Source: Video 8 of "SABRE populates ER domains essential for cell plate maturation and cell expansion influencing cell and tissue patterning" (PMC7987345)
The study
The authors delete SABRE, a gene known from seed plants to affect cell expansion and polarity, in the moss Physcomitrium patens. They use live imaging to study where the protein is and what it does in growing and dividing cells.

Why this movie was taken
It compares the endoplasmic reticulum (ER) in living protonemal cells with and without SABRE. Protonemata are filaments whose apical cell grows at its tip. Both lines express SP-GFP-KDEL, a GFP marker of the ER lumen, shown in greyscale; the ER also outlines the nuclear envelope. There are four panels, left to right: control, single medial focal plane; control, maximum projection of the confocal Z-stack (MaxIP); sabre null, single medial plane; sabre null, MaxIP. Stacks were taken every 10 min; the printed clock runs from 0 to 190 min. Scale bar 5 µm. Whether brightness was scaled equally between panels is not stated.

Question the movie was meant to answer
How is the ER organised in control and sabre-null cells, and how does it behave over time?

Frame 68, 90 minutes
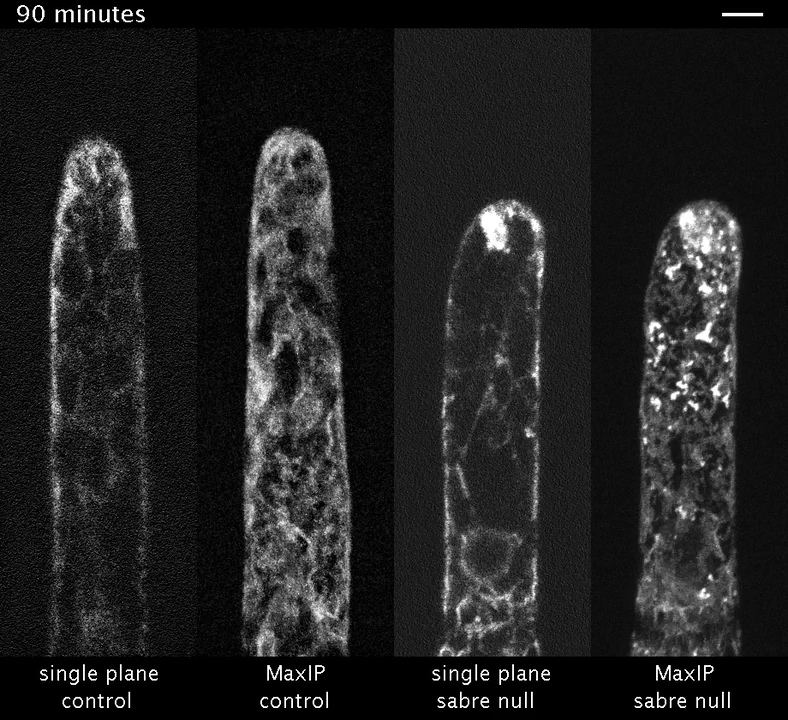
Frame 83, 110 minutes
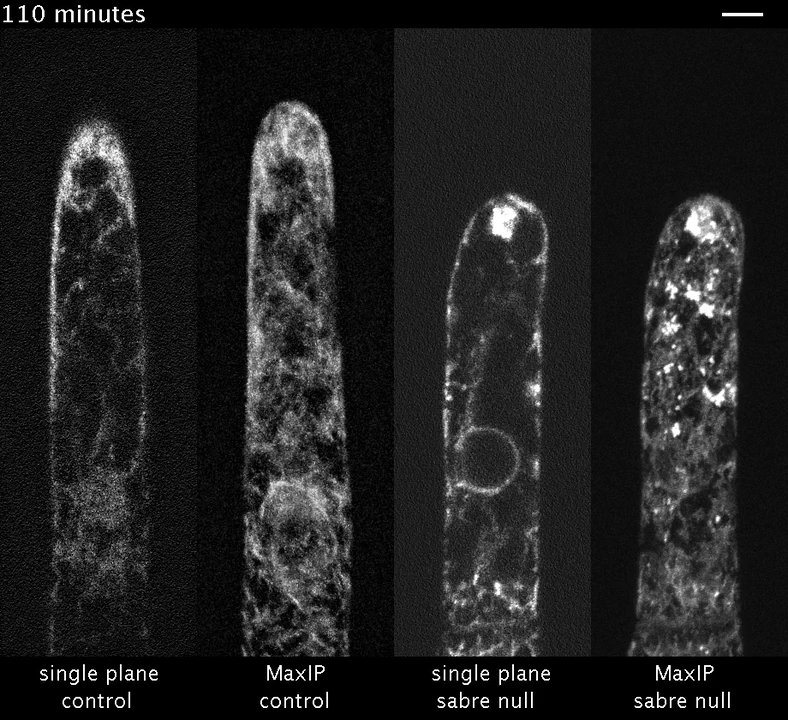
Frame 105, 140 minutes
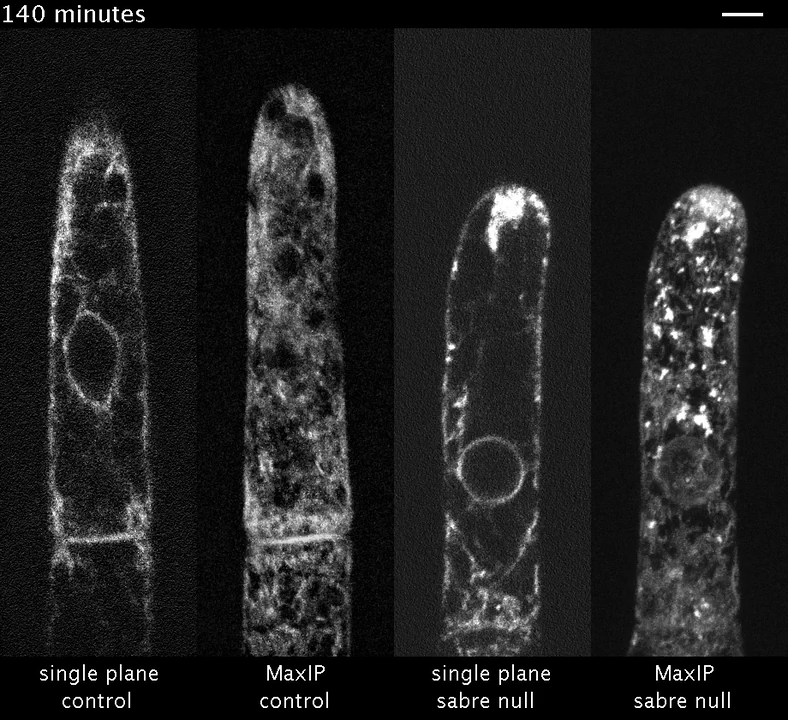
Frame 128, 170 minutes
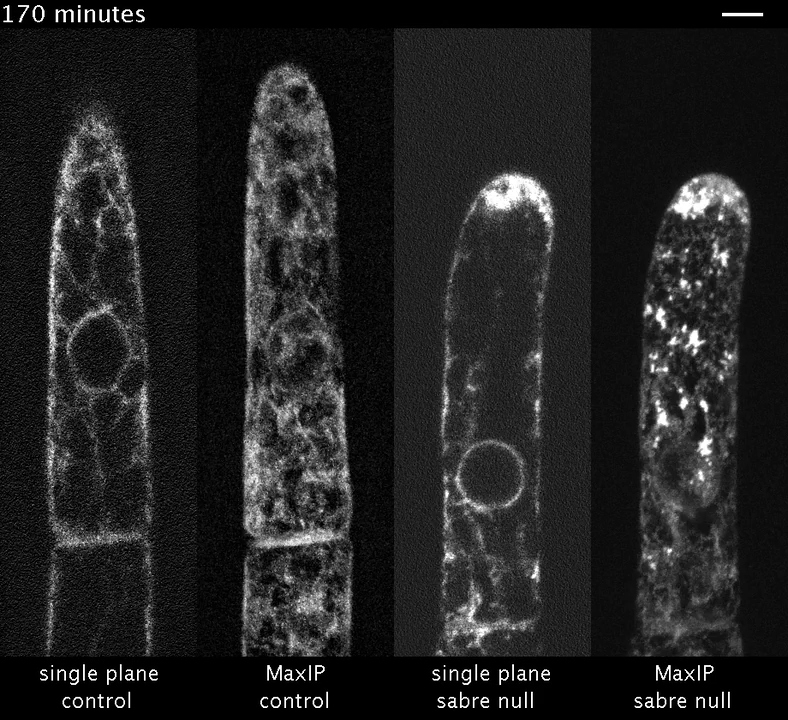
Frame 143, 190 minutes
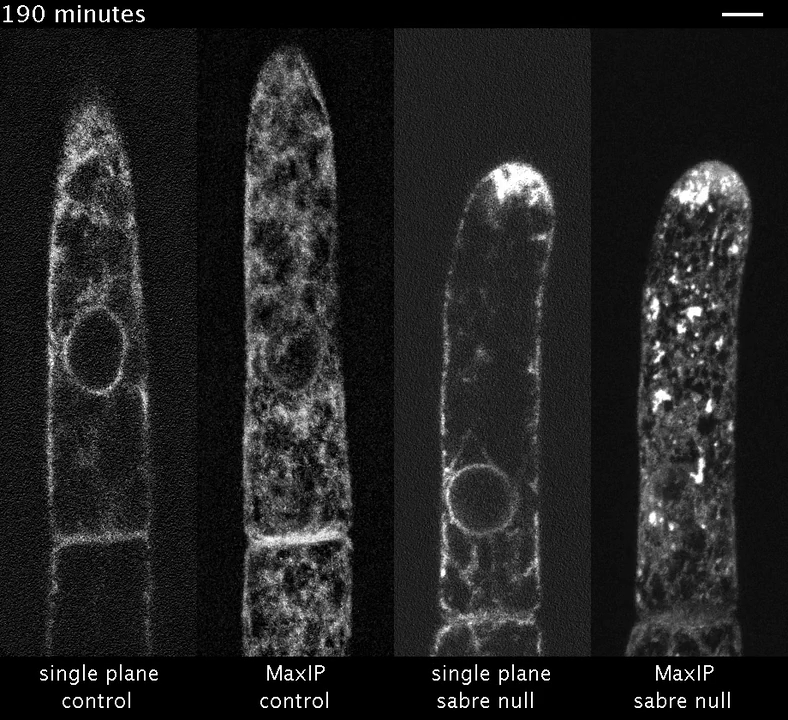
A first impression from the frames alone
ER at the new septum becomes bright and straight quickly in the control, but stays faint or irregular for about an hour in the null. Seen: the control ER line is bright and complete by 130 min, one time point after its first trace. In the null a faint line appears at 80 min, a dense uneven ER mass gathers on its tip side at 120-130 min and partly hides it, and a distinct line is seen only from about 140 min, still weaker than the control's. Inference: ER recruitment to, or settling along, the maturing cell plate may be delayed without SABRE, which would link the ER defect to cytokinesis. The null septum lies at the field edge and refocusing is possible; ER does not report the wall itself.

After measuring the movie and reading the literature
One mutant cell's ER lines new wall late
In one moss cell lacking SABRE, the endoplasmic reticulum formed a lasting bright line at the new dividing wall about 80 to 90 minutes after mitosis, against 12 to 30 minutes in three control cells, but the other three mutant cells that divided showed no such hour-long delay.

Counts first: the hour-long lag is seen in 1 of 4 sabre-null cells whose plate formed, and the test that would explain it, ER imaged with plate and microtubule markers in one null cell, does not exist in these movies.

When a moss filament cell divides, endoplasmic reticulum (ER) lies as strands in the phragmoplast, then gathers into a sheet along the new cell plate. In wild type the source paper shows this line bright by about 16 min. The first reader saw the sheet form at once in the control of Video 8 and about an hour late in the null.

For that cell the pixels agree. Control line contrast leaps from 20 to 89 between 120 and 130 min. In the null, mitotic ER shows at about 50-60 min and a faint midline at 70-80 min, but contrast wavers between 11 and 41 until 130 min and reaches 64 at 140. Mitosis to a lasting 80% of plateau takes 80-90 min against 20. The maximum projection gives the same schedule, so refocusing is an unlikely cause. The finished null line is not weaker in the medial plane. How long the null takes to reach half its plateau depends on the flank used, because the line brightens briefly at 90 min.

The other movies do not make this a rule. Mitosis to 80% takes 27 min in the Video 9 null against 12 in its control, and 50 and 30 min in the Video 10 nulls against 30. At 50% both Video 10 nulls (20 min) beat their control (30 min). In Video 12 one failing null keeps diffuse ER round its plate for hours. The Video 8 cell could lie between these outcomes; that is inference.

The paper, the nearest work opened, reports ER buckling in all 31 nulls, straightening 20-30 min later, diffuse ER in failing cells, and late microtubule clearance and callose. It says ER still accumulates without SABRE. Fig. 6B shows an early faint null line without comment. I found no ER intensity time course in the passages and figures viewed, nor in the search results.

What is left as new is small: one cell whose ER line came an hour late yet formed. Late plate maturation is the likeliest account, but cause and mechanism are untested, and an unhealthy or merely variable cell remains a serious rival. Timing ER intensity in the authors' 31 null divisions would show how common such lags are.

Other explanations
1. Cell-to-cell variation or ill health of this one cell, unrelated to a specific SABRE step: about 25%. For: not repeated in 3 of 3 other nulls that formed plates. Against: Video 9 null is slower than its paired control at every threshold, and the diffuse ER resembles failing nulls.
2. Focus or tilt: about 5%. For: septum near panel edge, 10-min stacks. Against: MaxIP shows the same schedule.
3. Display scaling, or luminal marker drawn into bright aggregates: about 5% for timing. For: some saturated pixels in the null and unknown scaling. Against: each cell is normalised to its own plateau.
4. Not a new septum: about 5%. Against: mitotic ER at 50-60 min, then strands and a midline as in Videos 9 and 10. The lower daughter nucleus is out of frame, so this stays open.
5. Direct recruitment of ER by SABRE: a cause that cannot be separated here from a late plate; the authors say ER still accumulates without SABRE.

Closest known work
Nearest, opened: PMC7987345 (the source). Same mutant and marker; reports ER buckling resolving in 20-30 min, diffuse ER in failures, late microtubule clearance and callose. Left as new: only the timing, in 1 cell, of a plate whose ER line forms about an hour late yet does form. PMC10360171 (maize, opened in passages): ER markers at or near the telophase plate in normal cells; no such mutant. Not opened, search openings only: PMC7866812 (katanin mutant fra2), delayed phragmoplast expansion and daughter-wall defects, no ER timing in the opening; PMC11275053 (sterol mutant smt2 smt3), ER-resident SMT2 moves to the division plane; PMC11990657 (moss ESYTs), ER-plasma membrane contacts.

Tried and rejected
Rejected: an hour's lag as the rule (0 of 3 other nulls); a permanently weaker null line (plateaus 74 and 77); refocusing as the cause (MaxIP). My first report said the direction repeated in 3 of 3 nulls; one is a tie, so it is 2 of 3 at 80% and 1 of 3 at 50%. A second clock, from the last mitotic ER figure, was added because first trace is set by eye; it weakens the general claim (Video 10 nulls reach 50% sooner than control). The first line window clipped two Video 10 lines and was replaced. Control MaxIP line is visible at 130 min but keeps brightening, reaching 80% only 30 min after first trace. Video 7 times are rough: mCherry, SABRE overexpression in one row, and contrast peaking above the plateau. Thresholds were chosen after seeing the data; no p value is offered. Not possible here: ER with plate and microtubule markers in the same null cell.

